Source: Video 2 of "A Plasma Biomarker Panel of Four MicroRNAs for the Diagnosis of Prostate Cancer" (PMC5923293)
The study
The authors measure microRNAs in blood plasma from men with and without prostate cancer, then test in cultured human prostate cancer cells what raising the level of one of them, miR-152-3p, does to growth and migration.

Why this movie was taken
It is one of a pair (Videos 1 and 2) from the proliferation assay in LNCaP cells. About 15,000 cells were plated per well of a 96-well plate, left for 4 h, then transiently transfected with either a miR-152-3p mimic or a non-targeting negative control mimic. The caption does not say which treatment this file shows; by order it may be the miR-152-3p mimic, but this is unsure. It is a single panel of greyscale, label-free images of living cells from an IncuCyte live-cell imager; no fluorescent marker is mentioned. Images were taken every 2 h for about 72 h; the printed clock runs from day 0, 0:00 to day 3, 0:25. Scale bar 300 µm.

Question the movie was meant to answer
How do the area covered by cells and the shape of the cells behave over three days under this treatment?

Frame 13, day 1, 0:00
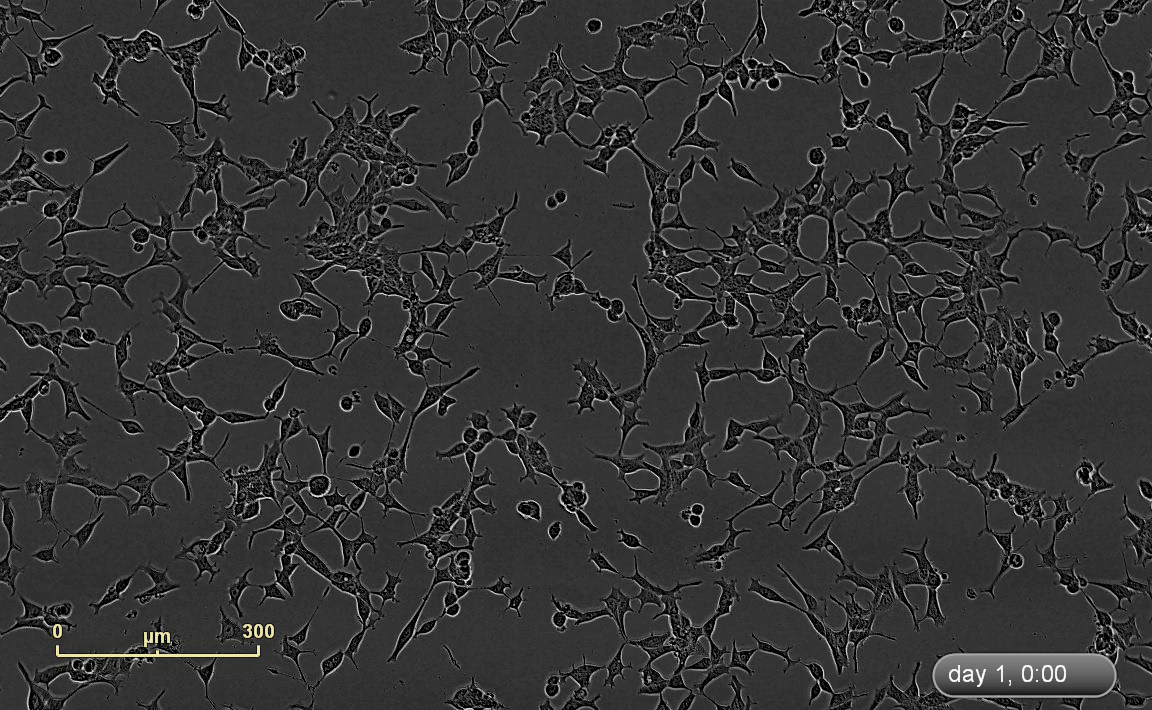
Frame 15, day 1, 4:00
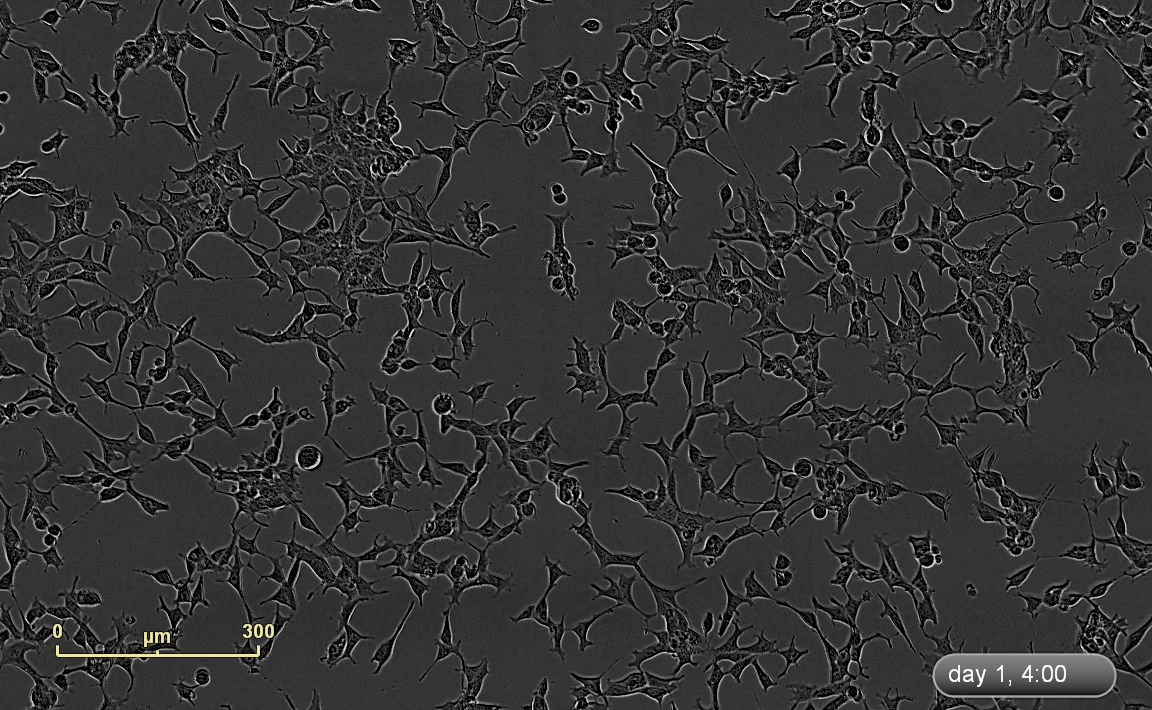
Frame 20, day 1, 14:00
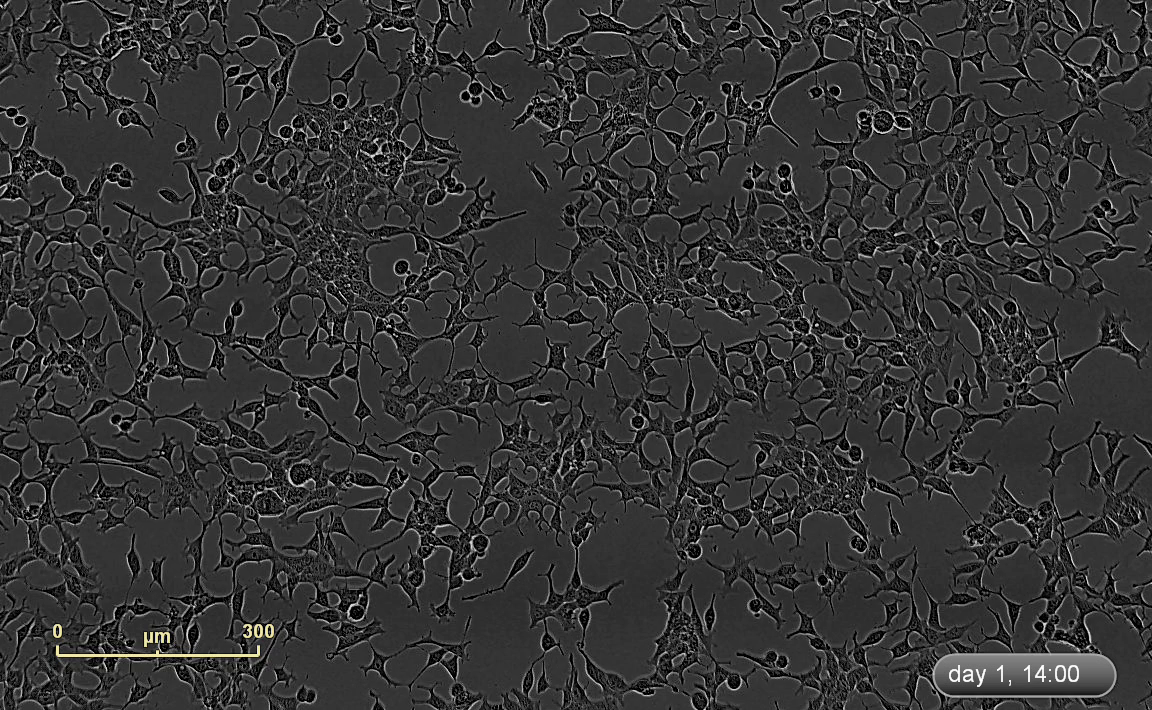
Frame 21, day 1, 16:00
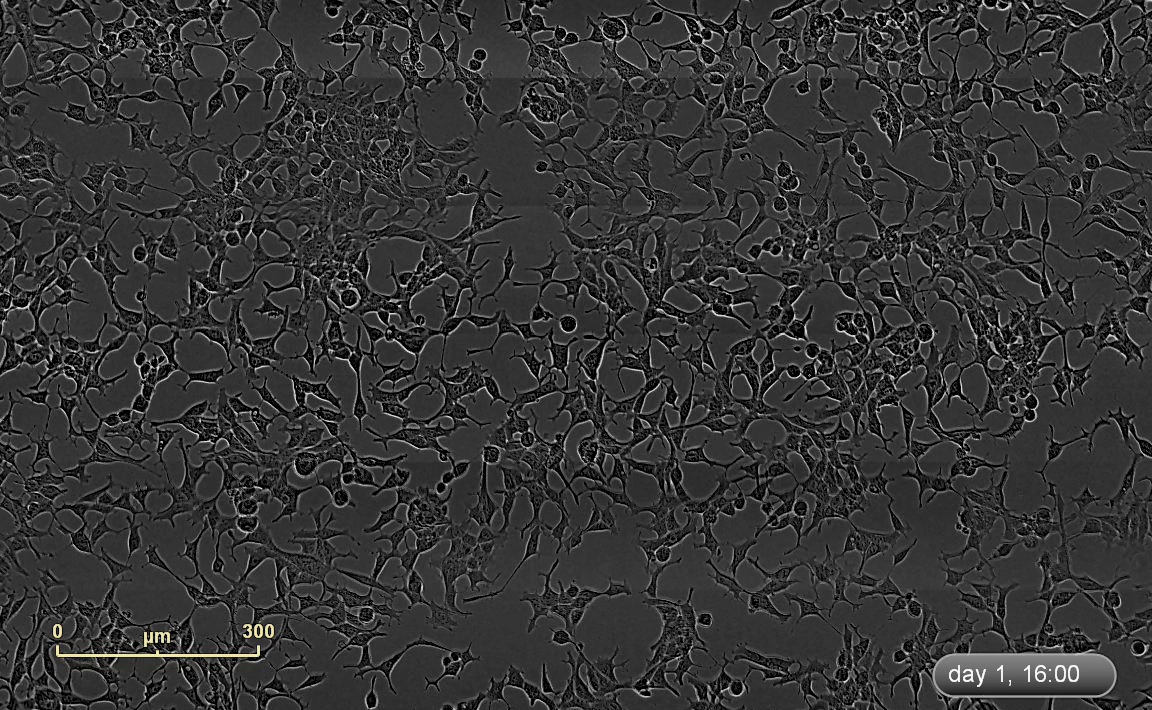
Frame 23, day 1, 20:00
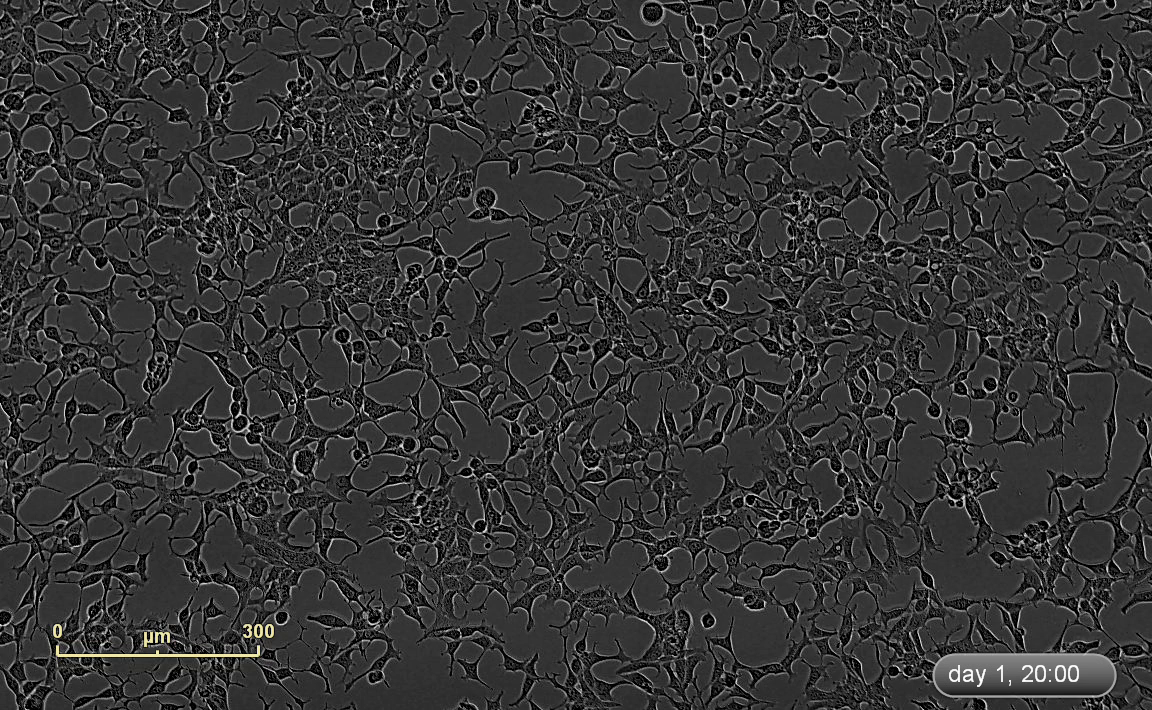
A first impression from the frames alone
Giant round cells stay round for about 18 to 22 h, then give way to a bright granular patch. Frames: two spheres about 33 to 36 µm across appear where flat cells lay. They persist at consecutive time points for about 22 h (day 1, 0:00 to 22:00) and 18 h (day 1, 16:00 to day 2, 10:00), and each is then replaced by a bright granular patch. A third very large sphere ends in a similar way. Established: ordinary mitotic rounding lasts about an hour, so this is not normal division. Inference: prolonged mitotic arrest followed by death or slippage in large, perhaps polyploid cells would fit. Swelling or a cell-in-cell structure would also fit. The shared ending in separate cells, against a background of fast round-to-flat turnover, is not explained by the background.

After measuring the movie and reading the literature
Two giant rounded cells stall, then break down
In a film of growing prostate cancer cells, two unusually large cells rounded up, stayed round for most of a day instead of the hour or so that division takes, and then gave way to a granular patch, apparently by dying.

What cannot be settled comes first: the movie has no DNA label, no death dye, 2-hour steps and one well per treatment, so mitosis, ploidy, death and any effect of the microRNA are not shown.

What is seen: most large LNCaP cells that round up do so for a few hours at most. Of about 17 large-round events here, 15 were tracked for three frames or fewer, as were all 12 in Video 1, though the detector can break long tracks. Two are different. In the lower-left network a dark textured sphere appears at day 1, 0:00, where flat cells had been, and is present in all 12 frames to 22:00; two hours later it is a coarse granular patch that fades. A second, near the top edge, is round in 10 of 10 frames from day 1, 16:00 to day 2, 10:00 and ends the same way. Both are 29-34 µm wide, against a median of 18 µm for round objects. The second jumps early, so its identity is firm for 14 h and likely for 18 h. The proposed third case fails: it is a persistent lumpy cluster.

What they are is inference. Established knowledge puts ordinary mitosis at about an hour. The second sphere shows a straight bright bar at 3 of 10 frames, as strong as in two briefly round, ordinary-sized cells in Video 1, so a metaphase plate is plausible. But the first sphere shows no bar in 12 frames, and the second shows none until about 12 h after rounding. A stalled mitosis in a large, perhaps polyploid cell remains my best guess, at 55%; a detached interphase cell that dies is the main rival. The abrupt granular break-down suggests death, but slippage into a vacuolated cell is possible.

A treatment effect is untested. Long events are 2 of about 17 here and 0 of 12 in Video 1, and strict large detections are 4 against 3. This file is probably the miR-152-3p well, judged by the density in Fig. 5b.

The source paper reports confluence and an unspecified morphology change, not this. Day-long arrest ending in death or slippage is well known under drugs, including in LNCaP. An independent study found S and G2/M accumulation and apoptosis in LNCaP with this microRNA, opposite in growth effect to the source. What is left as new is two undrugged examples. Histone-labelled replicates of both mimics, imaged every 5 min with a death dye, would decide.

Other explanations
1. Interphase cell that loses attachment and dies (non-mitotic), about 28%. For: no bar in 0 of 12 frames of A; smaller round cells also persist for many hours in Video 1. Against: diameter steady without progressive swelling; B's bar at 3 of 10 frames.
2. Cell-in-cell or compact cluster, about 10%. For: the third object looks like this. Against: no inner circular boundary seen in A or B.
3. Succession of different cells, about 5%. For: B's jump at frames 22-23. Against: constant size and texture.
4. Bubble, debris or imaging artefact, about 2%. Against: textured interior, break-up, stable stage.
Separate question, miR-152-3p as cause: untested. Long events 2 of about 17 against 0 of 12, one well each, is no evidence of a difference; strict detections at or above 29 µm are 4 against 3. Only outside support: S and G2/M accumulation and apoptosis in LNCaP in PMC5870254.

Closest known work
Nearest: PMC6888667 (opened). LNCaP and other prostate lines under anti-mitotic FX-9, live imaging: death during proliferation, and enlarged multinucleated cells attributed to slippage. Same line and fates; differs in being drug-treated.

PMC3006339 (opened): phase-contrast timing of drug-arrested mitosis, mean 12-30 h before slippage with caspases blocked, death as the alternative. Same time scale, other lines, drug-induced.

PMC5870254 (opened, passages): miR-152-3p mimic in LNCaP and PC3 lowers viability, increases S and G2/M cells and apoptosis. Same mimic and line; population assays only, growth effect opposite to the source paper.

PMC3208627 (not opened, abstract opening): mitosis of tetraploid cells.

Left as new: only two single-cell examples of day-long rounding of very large LNCaP cells without an anti-mitotic drug. No such report found in 8 title-and-abstract searches.

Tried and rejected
Third giant sphere with the same ending: rejected. Bubble or drift: rejected. Bar as a mitotic mark for both spheres: failed for A, 0 of 12 frames, and present in only 3 of 10 for B. Treatment difference in giant-cell number: not supported. Texture detector for granular endings: not specific, its top hits include clusters and ordinary round cells, so absence of such endings in Video 1 rests on tracking and eye. Strict round-cell detector misses many frames of A and B, so counts are lower bounds for duration. First drift script failed, rerun in a check.

